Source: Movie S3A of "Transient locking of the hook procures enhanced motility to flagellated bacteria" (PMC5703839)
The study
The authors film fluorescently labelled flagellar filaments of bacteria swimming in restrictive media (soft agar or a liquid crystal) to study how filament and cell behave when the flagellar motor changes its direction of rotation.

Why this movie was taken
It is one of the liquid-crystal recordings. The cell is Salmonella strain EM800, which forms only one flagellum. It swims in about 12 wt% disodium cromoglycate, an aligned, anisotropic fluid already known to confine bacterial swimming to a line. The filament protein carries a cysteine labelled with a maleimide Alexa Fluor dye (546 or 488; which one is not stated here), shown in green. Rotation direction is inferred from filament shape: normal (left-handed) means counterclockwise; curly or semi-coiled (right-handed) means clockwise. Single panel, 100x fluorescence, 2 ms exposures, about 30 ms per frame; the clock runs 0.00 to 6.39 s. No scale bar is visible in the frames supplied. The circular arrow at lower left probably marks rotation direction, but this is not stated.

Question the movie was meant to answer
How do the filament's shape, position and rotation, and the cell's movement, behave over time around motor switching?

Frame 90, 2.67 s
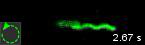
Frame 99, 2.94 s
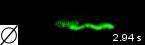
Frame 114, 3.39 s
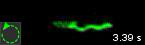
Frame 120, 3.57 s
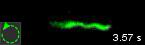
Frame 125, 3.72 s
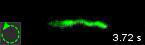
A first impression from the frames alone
Filament draws in toward a stationary body as the motor stops, then springs out as counterclockwise rotation resumes. Seen: between about 2.91 and 3.09 s the free tip moves toward the body by about a third of a helical wavelength. The body's front does not move back by a comparable amount. The tip holds this position until about 3.27-3.30 s, then returns outward within about 0.06 s as crests begin running tipward again. The body front edges forward at the same time. Established: there is no inertia at this scale, so a passive helix should simply stop when torque stops; inward motion needs stored elastic energy or reversed torque. Inference: either a wound hook and proximal filament relaxed as torque fell, or a short clockwise torque acted before being cancelled. An aborted switch is therefore a real candidate, although the cell never reverses. A helix sliding back along its own path would meet little sideways drag, which could explain why the filament moves and the body does not.

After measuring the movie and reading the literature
Bacterial tail briefly pulled in, then released
When this bacterium's single tail stops turning, its base is displaced alongside the cell and the whole tail is drawn in by about a third of a wave, then slips back out as normal rotation resumes; the authors already show this same event as a failed attempt to flip the tail.

The cause of this event cannot be tested here: no clockwise turn is resolved at 30 frames per second, and there is no cheY-deleted control. The movement itself is real.

A single-flagellated Salmonella cell swims left in a liquid crystal, pushed by its counterclockwise filament. At 2.94 s rotation stops. In four frames the free tip retreats 6.4 pixels toward the body, holds, then jumps back 3.8 pixels in one frame as rotation resumes. The body front stays still meanwhile. Tip-to-front length falls from 58 to 51 pixels, outside anything else in the movie. Wavelength and amplitude are preserved, so this is neither tilt nor compression. The base moves forward and the first segment folds beside the body.

In the opened movies, 4 of 4 brief intervals marked as no rotation by the authors show draw-in and release: S3A, S3B and S3C clearly, S2C weakly. These are examples chosen by the authors, not a sample. S4A, where the filament becomes curly without base reorientation, shows none. The longer first pauses in S3C and S2C go on to full reversal, so the draw-in resembles the opening of a reversal.

The first reader offered elastic relaxation or an aborted switch. One later stall in S3A, at frames 143-152, has no draw-in. It speaks mildly against relaxation, but it is one event, and a stall under load would keep the hook wound. Two arguments failed on checking. In S3B the filament was still turning slowly before the tip retreated, so I cannot say that stopping came first. Sliding along the helical path dominates in S3A, but in S3B the crests follow about 69% of the tip's retreat. In both, the crests shift tipward relative to the tip, which does not fit a clockwise-rolling filament pulling itself in.

The source paper already describes this as case B, an incomplete reversal, 14 of 146 switches: the hook locks after a clockwise switch, starts to swing the base, and unlocks when the motor returns to counterclockwise. Figure 6 B1-B4 uses this very movie, and Figure 5 draws it. The nearest other paper opened, on cheY-deleted E. coli, shows filaments rolling about their bases without any switch, so the switch should not be taken as proven. I put active reorientation after a brief switch at 75% and hook locking at 55%.

The observation is confirmed, the aborted-switch half of the interpretation is favoured but not proven, and the finding is in the source paper. Only the measured size and speed are added.

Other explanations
1. Passive elastic relaxation of wound hook and filament as torque falls, about 13%. For: the paper invokes hook unwinding for the stop. Against: the one unmarked pause without draw-in (n=1; not decisive); a 0.37-wavelength base displacement is large for a 55 nm hook (inference). Untested: removal of motor drive.
2. Bending at the base under load or a polymorphic junction, without a locked hook or without a switch, about 8%. For: cheY-deleted E. coli filaments roll about their bases and reverse without switching (PMC7326100). Against: the paper argues against polymorphic bending, but no cheY control was made.
3. Clockwise rolling of the left-handed filament drawing it in, about 2%. Against: that should push the filament away from the body (established mechanics), and crests shift tipward relative to the tip in both events measured: 3.8 px in S3A and 2.0 px in S3B.
4. Out-of-plane tilt, about 1-2%. Shortening by 12% needs about 28 degrees and a shorter projected wavelength; measured 18 against 17 px in S3A and 17.5-18.5 against 17 in S3B.
5. Display or frame artefact, <1%: no repeated frames; clock overlay excluded.

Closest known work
PMC5703839 (opened): the source; same event, same movie, same aborted-switch reading. Left as new: only the measurements of size and speed.
PMC7326100 (opened in passages), nearest paper outside the source: filaments of cheY-deleted E. coli roll about their bases and reverse the cell without switching. Same: base reorientation with normal filaments. Different: bundles of jammed cells, complete reversals, no aborted single-filament event.
PMC9133114 (word search inside the paper found no mention of Duchesne, 'unwind', 'locked' or 'pause'; abstract seen): hook stiffening, mechanics only.
PMC7522084 (abstract only): forward-backward E. coli swimming with right-handed filaments; not this event.

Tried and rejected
- First tip tracker caught the clock overlay (fixed at 140 px); redone with rows 19-31.
- Tilt, compression and repeated frames tested and rejected.
- 'Stop precedes draw-in in S3B' tested and withdrawn: still turning slowly in frames 147-150.
- 'Filament slides mainly along its own helical path' narrowed: in S3A the crests follow about 40% of the tip retreat, but in S3B about 69% (-4.4 of -6.4 px), so the slide does not repeat as the main motion.
- S2C second event is weak: length change only about 2 px, both ends shift.
- S4A tracking had dropouts to about 20 px where the dim filament separated in thresholding; ignored after viewing the frames.
- S2C baseline sd of 4.17 was inflated by overlay masking; replaced by local baselines.

